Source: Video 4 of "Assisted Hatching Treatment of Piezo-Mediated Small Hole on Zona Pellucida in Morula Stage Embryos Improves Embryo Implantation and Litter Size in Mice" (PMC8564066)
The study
The authors use a piezo-driven micropipette to open or thin the zona pellucida (ZP), the coat around the embryo, of mouse embryos at the two-cell, four-cell or morula stage. They compare four treatments (small hole 10 µm, large hole 40 µm, small thinned area 40 µm, large thinned area 80 µm) for later development and hatching.

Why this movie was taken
It is the example of the large area thinner (LT) treatment, on one two-cell embryo. Two-cell embryos were flushed from the oviducts of superovulated, mated CD1 females at 1.5 days postcoitus. Single panel, greyscale transmitted light, no fluorescent marker. A holding pipette is at left, the embryo in the middle, and the blunt piezo-driven operation pipette (outer diameter 5 µm) at right. In LT, continuous piezo pulses are combined with movement of the pipette along the ZP surface. The label 'LT = 80 µm' gives the treatment and its nominal diameter. Scale bar 50 µm. Frame interval not given; the methods state each operation was finished within 30 s.

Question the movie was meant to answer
How is the large-area thinning carried out, and what happens to the ZP and the embryo during it?

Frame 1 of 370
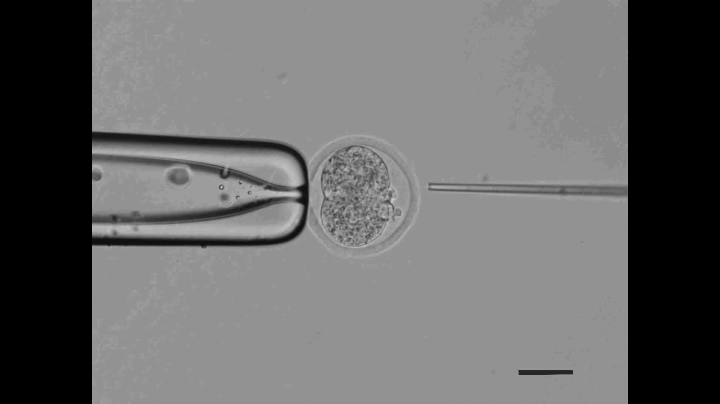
The zona pellucida (ZP) still forms a complete coat around this two-cell mouse embryo, and the piezo pipette has not yet touched it. The ZP is an extracellular gel of cross-linked glycoprotein filaments (ZP1–3 in mouse), secreted during oocyte growth. It holds the blastomeres together and protects the embryo in the oviduct. In normal development the blastocyst later escapes by expanding against it, helped by proteases. Assisted hatching weakens the coat in advance. Here, piezo pulses should erode its outer face over a wide arc without piercing it, testing whether the ZP can be thinned while the blastomeres stay unharmed.

The embryo looks healthy: two similar, granular blastomeres with smooth, unbroken outlines are pressed together along the cleavage plane. Small bodies at the furrow, probably a polar body and fragments, lie in the perivitelline space, the fluid gap between the cells and the ZP. Facing the pipette the coat is an even, nearly featureless band roughly 7–8 µm thick. Its outer margin already has one small frayed step on the flank of one blastomere, so not all unevenness seen there can be blamed on the treatment. Suction holds the embryo with its cells toward the holding pipette, so the gap is widest facing the operation pipette. That probably gives the blastomeres a safety margin. The blunt tip waits about 8 µm outside the ZP.

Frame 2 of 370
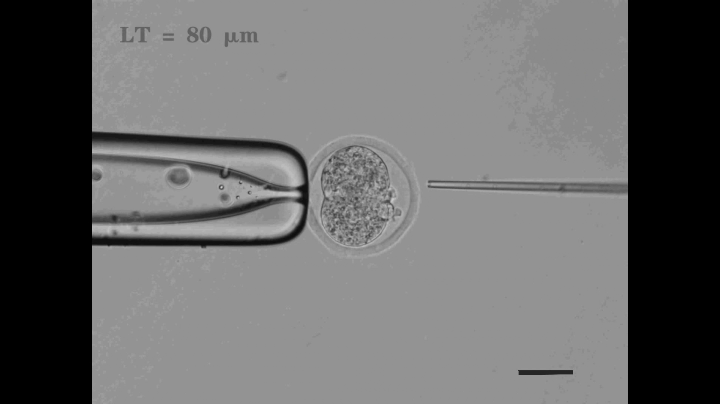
The embryo and its zona pellucida (ZP) have not changed. The coat is still even in thickness and plain in texture on the side facing the operation pipette, with only the small frayed step it already had, and both blastomeres keep their outlines and their position in the perivitelline space. Only the pipette has moved, by about 2 µm sideways and without touching the coat, which fits the operator lining up the tip. The ZP is therefore still in its untreated state, and any later dent, groove or thinning can be judged against it.

The treatment label now shows how much coat is to be altered. The ZP is roughly 105 µm across, so an 80 µm area would span about a quarter of its outline in this optical section. The 5 µm tip is far narrower than that, so it will have to travel along the curved surface, wearing away the glycoprotein matrix bit by bit.

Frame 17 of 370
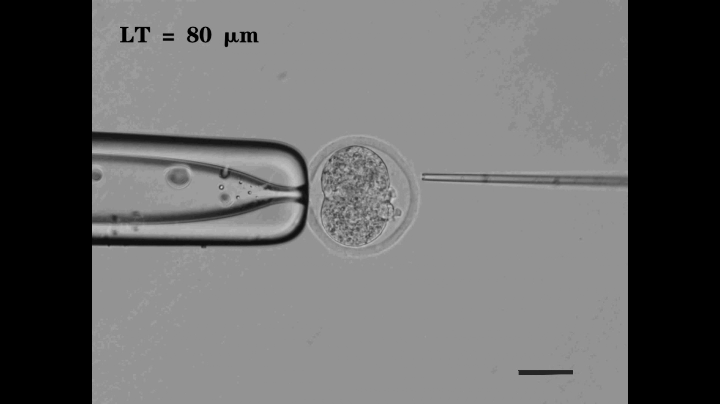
The zona pellucida (ZP) is still untouched, and the embryo shows no response. The tip has closed to within roughly 3–5 µm of the coat, moving about 5 µm inward and 7 µm sideways, mostly in the later part of the interval. The ZP ahead of it keeps its smooth curve and even thickness, so neither contact nor fluid pushed by the approaching pipette is visibly deforming this gel.

The sideways shift takes the tip away from the small bodies at the furrow and toward the flank of one blastomere. There the perivitelline space is still about 20 µm deep, enough for the coat to bend inward somewhat before it presses on the cell. The operator is probably choosing where the thinning starts; an off-centre start would also suit a sweep along the curved surface. Both blastomeres keep their outlines and position, so holding suction is not visibly distorting them.

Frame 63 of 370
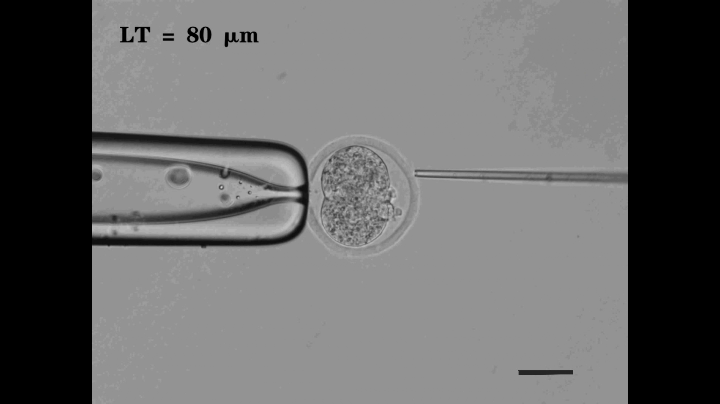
The zona pellucida (ZP) now appears to be in contact with the operation pipette, but the coat shows no clear damage. The tip has advanced about 6 µm and slid about 3 µm further along the flank of the same blastomere. It closes the gap quickly at first, then ever more slowly, and for the last dozen or so frames rests almost still at the coat. It now lies at the outer edge of the ZP, perhaps 1–2 µm into the band and well short of its inner face.

The ZP keeps its curve, and the embryo is not pushed against the holding pipette, so the contact force must be small. At this contact the tip either presses the gel in slightly or has begun to wear its surface; these frames cannot separate the two, nor show whether piezo pulses have started. The blastomeres and furrow bodies keep their shape and position, which suggests that little force is reaching them through the perivitelline fluid.

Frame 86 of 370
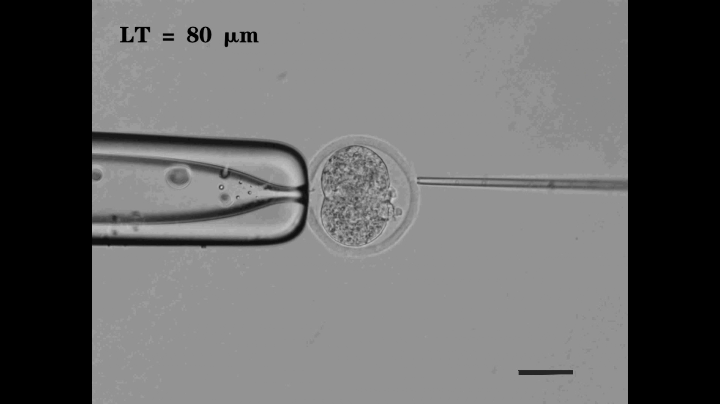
The zona pellucida (ZP) is now being traversed along its outer face, as the large-area treatment requires, and its gel begins to change where the tip works. The tip has slid about 7 µm along the flank, back toward the level of the furrow bodies. It also backed out about 2 µm, matching the outward curve of the coat, so it stays at the outer edge without going deeper. This supports the earlier guess that the off-centre position was the start of a sweep.

The band there turns paler, and a short dark radial streak crosses it at the level of the tip. The coat keeps a continuous outline, with no groove. A streak reaching the inner part of the coat, from a tip confined to its outer edge, suggests that pulses are on and disturb the filament network in depth; pulses themselves cannot be seen, and pressing alone might also bunch the gel. The embryo neither rotates nor shifts against the holding pipette, so tangential drag on the ZP is too weak to overcome the suction. Both blastomeres and the furrow bodies stay in place, separated from the tip by the coat and perivitelline fluid.

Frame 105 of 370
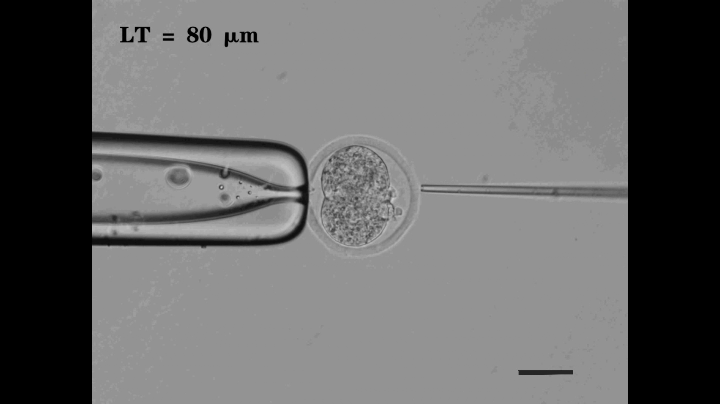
The zona pellucida (ZP) keeps its full outline, but the gel just treated keeps a changed texture, and its contact with the pipette is lightening. The tip has slid another 7 µm or so toward the furrow bodies, for a total path of about 14 µm along the coat. It has also backed out about 3 µm, mostly late in the interval. The ZP curves outward by only 1–2 µm over this stretch, so the tip now sits at the very edge of the coat or just clear of it.

The passed stretch shows no groove or dent, yet its band stays paler and the dark radial streak remains after the tip has moved on. Elastic indentation would have recovered, so the filament network has probably been rearranged, although no loss of thickness can be seen. A small dark speck also appears in the perivitelline fluid behind this stretch. It could be a fragment freed from the coat's inner face, or existing debris stirred into focus. The embryo stays seated on the holding pipette, and both blastomeres keep smooth outlines, with no sign of force reaching them.

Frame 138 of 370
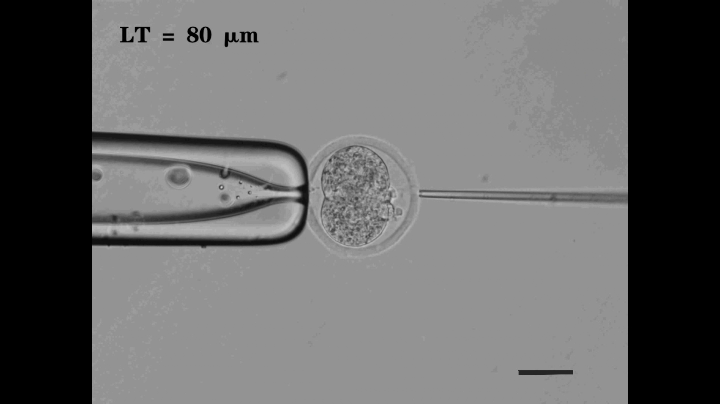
The zona pellucida (ZP) is touched again and changes abruptly at the contact, although it keeps its outline. The tip slides about 5 µm more toward the cleavage plane, pauses at or just outside the coat's edge, then moves inward by 1–2 µm late in the interval, into the outer layer. The earlier retreat was therefore temporary, perhaps a correction to the coat's curvature.

Within a few frames of this inward move, dark radial streaks alternating with paler gel appear across the coat next to the tip. They were absent while the tip paused outside, so the contact, probably with piezo pulses, caused them. In mouse the inner ZP fibrils run radially and the outer ones along the surface [PMC8391237], so the streaks may be inner fibrils bunched or parted by vibration; that is a guess. The path now totals about 19 µm, roughly a quarter of the nominal 80 µm. A speck is again visible in the narrow fluid gap behind the ZP. The blastomeres, the main furrow bodies and the ZP's seat on the holding pipette do not shift, so the disturbance is local to the coat and nearby fluid.

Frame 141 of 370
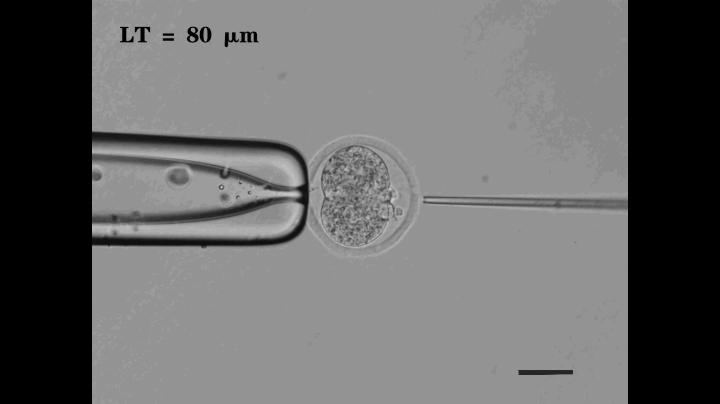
The zona pellucida (ZP) has been released from contact, and the gel where the tip rested keeps its dark radial streaks. The tip backs out about 4 µm and shifts about 6 µm further along the coat, leaving a gap of roughly 3–4 µm outside it. This takes only three frames, whereas earlier slides of similar length took about twenty or more, so it is probably a quick repositioning rather than a thinning stroke.

Because the streaks outlast contact, they are a lasting change in the glycoprotein network, not the optical shadow of the tip or an elastic dent. The uncovered ZP otherwise keeps its curve, with neither notch nor outward tenting, so the gel did not visibly stick to the glass. Its outer margin now looks slightly less bulged here, by no more than about 1 µm, which would fit shallow wear. The tip now faces the furrow bodies. They and both blastomeres stay in place, so neither contact nor withdrawal visibly disturbed the cells.

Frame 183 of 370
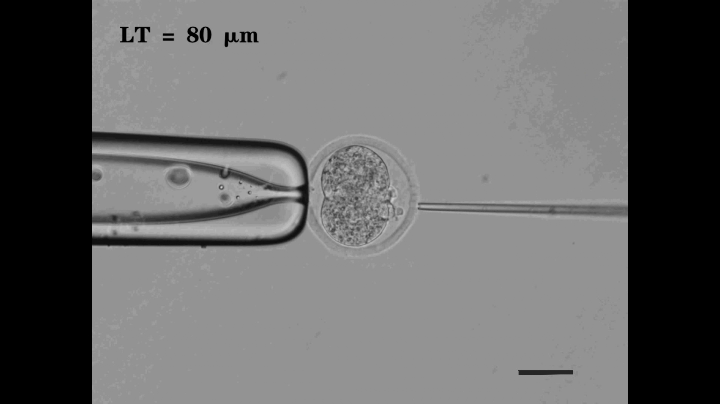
The zona pellucida (ZP) is touched again, and the altered stretch of gel now extends from the first blastomere's side across the cleavage plane to the start of the second's. The tip waits just outside, moves in about 4 µm to the coat's outer edge, rests there, and only then slides about 6 µm sideways. This supports the earlier withdrawal being a repositioning. The roughly 6 µm it skipped is little more than the tip's own width, and paler, streaked gel now runs across it without a break. The tip is some 30 µm along the coat from where it began.

The change again begins only as the tip arrives: coat that had stayed plain for the whole movie turns pale and streaked, while the coat ahead remains uniform. The sweep is therefore altering the gel locally, not the whole ZP. There is no notch or step, and the coat keeps its curve under the tip, so any loss of thickness is shallow. The furrow bodies behind the coat, where the fluid gap is narrow, hold their places and both blastomeres keep smooth outlines; inward force on the cells remains too small to see.

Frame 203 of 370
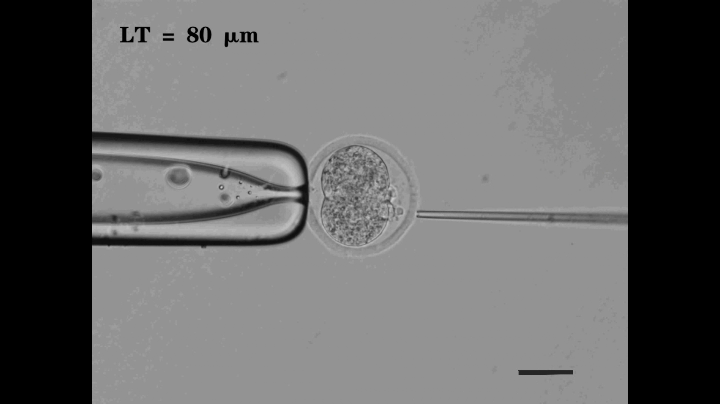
The zona pellucida (ZP) is now being altered past the cleavage plane, on the second blastomere's side, with the tip still at its outer edge. The tip slides about 7 µm further in small, uneven steps: a quick shift, a slow creep, then another short shift. It also moves in by roughly 1 µm, about as much as the coat curves away on this side of its widest point, so the tip is tracking the surface rather than digging deeper.

The sweep now spans about 37 µm from the start, nearly half the nominal 80 µm. Gel behind the tip is paler with dark radial streaks, and gel ahead is still plain, so each short stop leaves its mark; this suits local working by repeated pulses better than simple tracing. There is no step or groove, so any thinning must be shallow. More small dark specks now lie in the perivitelline fluid behind the treated arc, either freed from the coat's inner face or stirred up by vibration. Both blastomeres stay in place, and the embryo does not rotate on the holding pipette, so drag on the ZP remains weak.

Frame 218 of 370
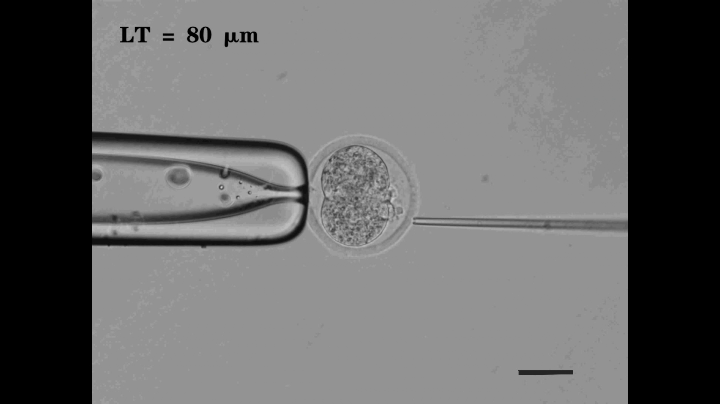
The zona pellucida (ZP) is now altered further down the second blastomere's flank, with the tip still at its outer edge. The tip creeps about 2 µm sideways, stays nearly still at the coat, then slides about 4 µm more in a quick final step. It also moves inward about 3 µm, mostly in that last step, but the coat curves away by some 2–3 µm here, so little or none of this is deeper penetration.

The sweep now spans about 44 µm, just over half the nominal 80 µm. The boundary between streaked and plain gel advances with the tip, so hold-and-step movement is probably how the pulses are spread along the arc. The coat behind the tip still shows no step or groove. The outermost furrow body has crept by about 1 µm and looks slightly different, while the other furrow bodies stay sharp and still; it is loose in the perivitelline fluid and may be responding to vibration. Dark specks persist in that fluid. Both blastomeres keep smooth outlines and stay in place.

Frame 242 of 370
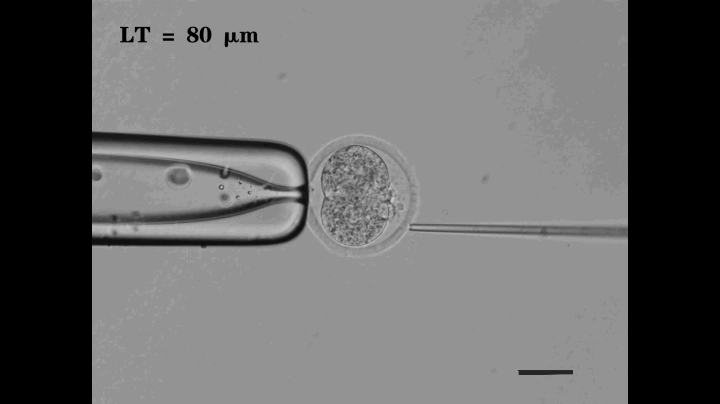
The zona pellucida (ZP) is being worked further round the second blastomere's flank and probably starts to shed material. A small granular patch appears just outside the coat, right beside the leading side of the tip, early in this interval, and drifts to about 10–15 µm from it. Nothing was visible there before, so glycoprotein gel loosened by the pulses is likely, though debris drawn in by stirring remains possible. The tip travels about 7 µm along the coat: a slow creep, one quicker step, then a near-hold with a slight drift. Its inward movement of about 3 µm matches the coat's curvature here, so it skims the surface rather than boring in. The sweep now spans roughly 51 µm, with pale, streaked gel behind it.

Inside the coat, the outermost furrow body looks rounder and has moved about 3–4 µm away from the tip, toward the first blastomere, while the other furrow bodies, blastomeres and ZP stay put. Piezo vibration passing through the gel could be stirring the perivitelline fluid and carrying this loose body. The blastomeres, larger and pressed together, keep smooth outlines and show no sign of damage.

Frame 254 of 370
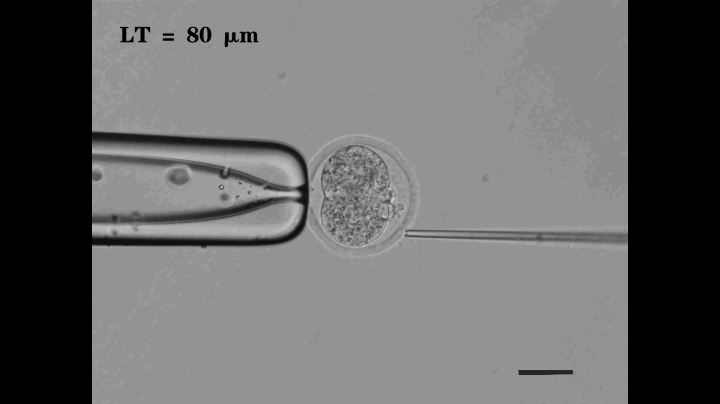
The zona pellucida (ZP) is being worked continuously down the second blastomere's flank, now faster but still with the tip only at its outer layer. The tip covers about 7 µm of arc, fairly steadily, in roughly half the frames the last such stretch needed. Its inward movement of about 4 µm again matches the coat's curvature, so it stays within the outer 1–2 µm. The sweep now spans about 58 µm, nearly three-quarters of the nominal 80 µm.

The coat just passed is paler and streaked like the rest of the treated arc, with no step, so the faster travel still alters the gel. The granular patch outside the coat has shifted along with the tip, or been renewed, and again lies about 10 µm ahead of it. Material that keeps appearing where the tip works fits gel shed or pushed along by the pulses.

The outermost furrow body stays about where it was. It has not returned, and its neighbours look the same as before, so a real displacement is likelier than a focus change. Both blastomeres remain smooth and in place, with the fluid gap still separating the nearer one from the worked coat.

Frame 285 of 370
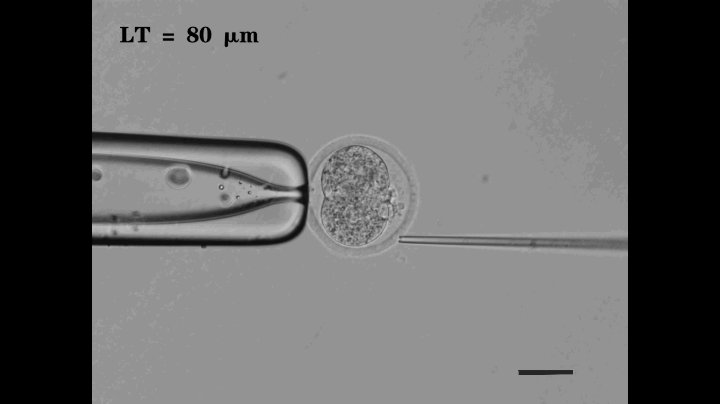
The zona pellucida (ZP) is still being worked along the second blastomere's lower flank, with contact staying in its outer layer. The tip nearly holds at first, then creeps fairly steadily, covering about 8 µm of arc. It moves inward by nearly 6 µm, but the coat curves away just as much, so its depth in the ZP is unchanged. The sweep now spans about 66 µm, some four-fifths of the nominal 80 µm. The gel behind it is streaked, and the coat has no clear step.

The granular patch beside the coat just ahead of the tip has grown and moved some 12 µm away from the coat. It is likely to be glycoprotein gel shed by the pulses, because it first appeared at the tip and enlarges as the sweep goes on. Another free particle drifts about 10 µm the same way, so fluid flow probably carries both. The blastomeres keep smooth outlines and stay seated, so the surface work still produces no visible strain on the cells.

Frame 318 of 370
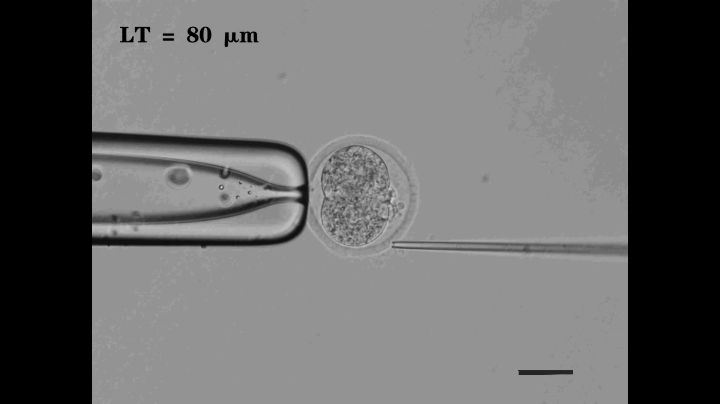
The zona pellucida (ZP) is still being worked along the second blastomere's lower flank, and more loose material appears beside it. The tip creeps steadily over about 8–9 µm of arc, and its inward movement of some 7 µm follows the coat's curvature, so contact stays in the outer layer. The sweep now spans about 75 µm, close to the nominal 80 µm. The passed gel is pale and streaked, but the coat keeps a continuous outline with no step, so any loss of thickness remains shallow.

The first granular patch stays beside the coat for most of the interval. A second one emerges ahead of the tip, about 20 µm further along the ZP, and the two are present together before the first fades out near the pipette. The material therefore did not simply jump; fresh granules are appearing where the sweep is heading, which suits gel being shed or frayed and pushed ahead of the tip. The free particle only drifts slowly. The fluid gap narrows here, yet the nearer blastomere keeps its smooth outline and position, so little force reaches it.

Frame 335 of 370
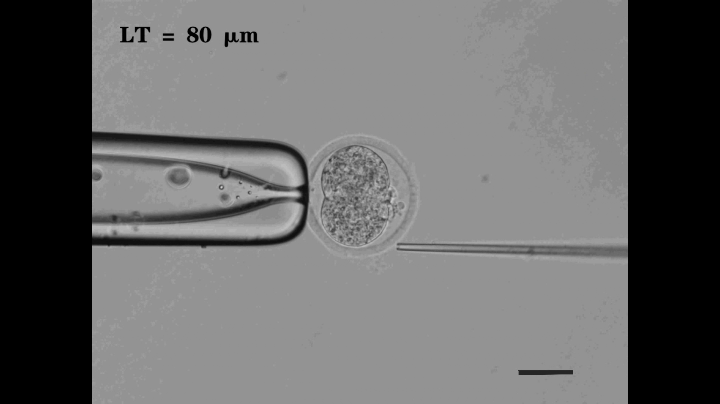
The zona pellucida (ZP) is released at what is probably the end of the sweep, still a closed coat. The tip stays almost still in the outer layer for most of the interval, sliding only 2–3 µm further, then backs out about 5 µm within the last three frames. The tip's path along the coat is about 77 µm; adding its 5 µm width gives close to the nominal 80 µm, so the stop fits, although a brief repositioning like the earlier one remains possible.

The uncovered coat shows no hole and no sharp step. It neither tents outward nor follows the glass, so the gel did not visibly stick. Its pale, streaked texture stays where the tip has passed.

The granular patch beside the coat, just ahead of the tip, enlarges and spreads outward from the ZP while the tip works in one place, and the distant free particle is not carried with it. Continued shedding or fraying of the gel at the tip, helped by local stirring, is likelier than bulk flow; its composition is unknown. Both blastomeres keep smooth outlines and do not rebound, as expected if the tip was not pressing on them.

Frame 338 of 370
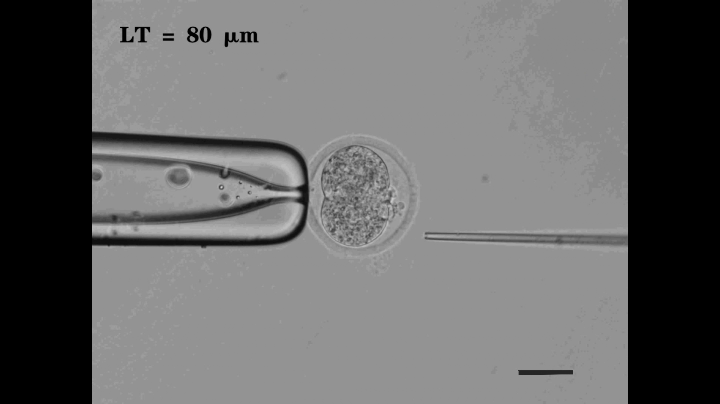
The zona pellucida (ZP) is now fully free of the operation pipette and keeps its round shape, so the sweep has very probably ended. The tip pulls back about 19 µm almost at once, then more slowly by some 7 µm while drifting about 10 µm toward furrow level, leaving a gap of roughly 15 µm. The mid-sweep repositioning opened only 3–4 µm, so a simple skip along the coat is now unlikely, though a return for a second pass is not excluded.

The uncovered ZP neither springs outward nor follows the glass, so no elastic strain or adhesion was visibly holding the gel. The whole swept arc is paler and crossed by dark radial streaks, while the coat on either side keeps its original look. The altered network therefore outlasts contact, with no hole or clear step. The granular patch beside the coat stays put despite the fast withdrawal, so it may be loosely attached to the ZP, perhaps as frayed glycoprotein, or simply beyond the disturbed fluid. Both blastomeres and the furrow bodies remain unchanged.

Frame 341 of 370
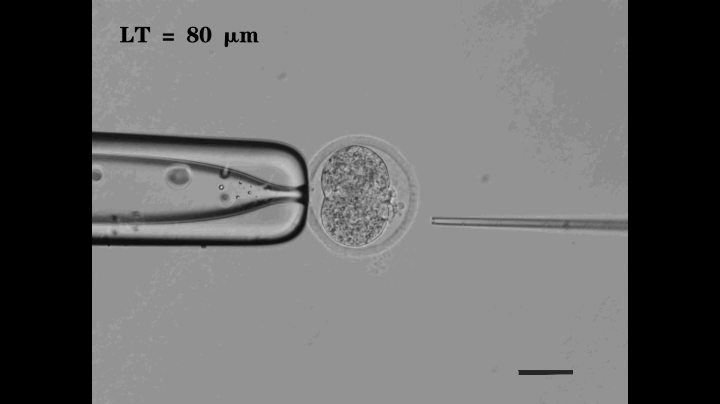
The zona pellucida (ZP) stays free of the pipette and keeps its round, closed shape and its streaked swept arc, so nothing further changes now that the sweep has stopped. The tip moves about 14 µm back toward furrow level and 6 µm outward, fastest at first. It travels around the coat with a gap still near 15 µm, so no second thinning pass has begun. The operator is probably re-centring the tip.

With the swept arc exposed, the ZP shows no opening, inward collapse or delayed bulge. Although its texture is altered through much of its depth, the remaining glycoprotein network still holds the coat's shape. The granular patch beside the coat keeps its place, which fits loosely attached frayed gel but equally debris resting nearby. The blastomeres and furrow bodies keep their outlines and positions, so the movie shows no immediate mechanical injury; later development cannot be judged from it.

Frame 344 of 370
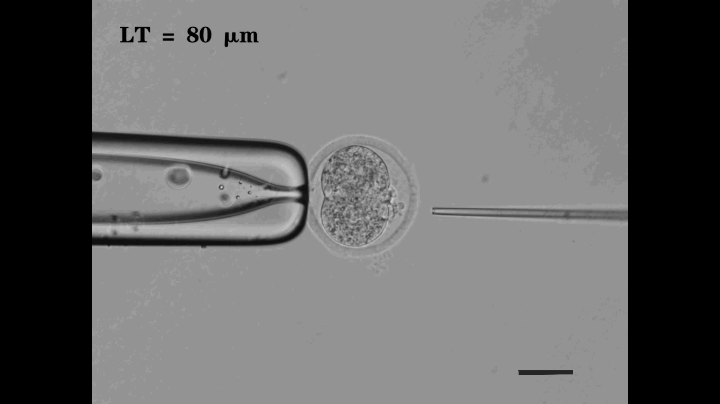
The zona pellucida (ZP) and the embryo do not visibly change; only the operation pipette moves. The tip travels about 9 µm further toward furrow level, mostly at the start and then more slowly. It stays roughly 13 µm outside the coat, so no second pass has begun, and re-centring remains the likely reason.

The exposed arc stays round and closed, so the remaining glycoprotein network still carries the coat's shape without slow sagging or bulging. Its band is paler with dark radial streaks, unlike the coat away from the sweep. Around the cleavage plane its outer margin lies about 0.5–1 µm further in than before treatment; lower on the second blastomere's flank no shift can be measured. That fits shallow, uneven wear, near the limit of what this image can resolve. The granular patch keeps its place beside the coat near the end of the sweep, where loosened gel could collect, though its composition is unknown. Both blastomeres and the furrow bodies keep their outlines and positions, so no delayed swelling, shrinkage or lysis is visible so far.

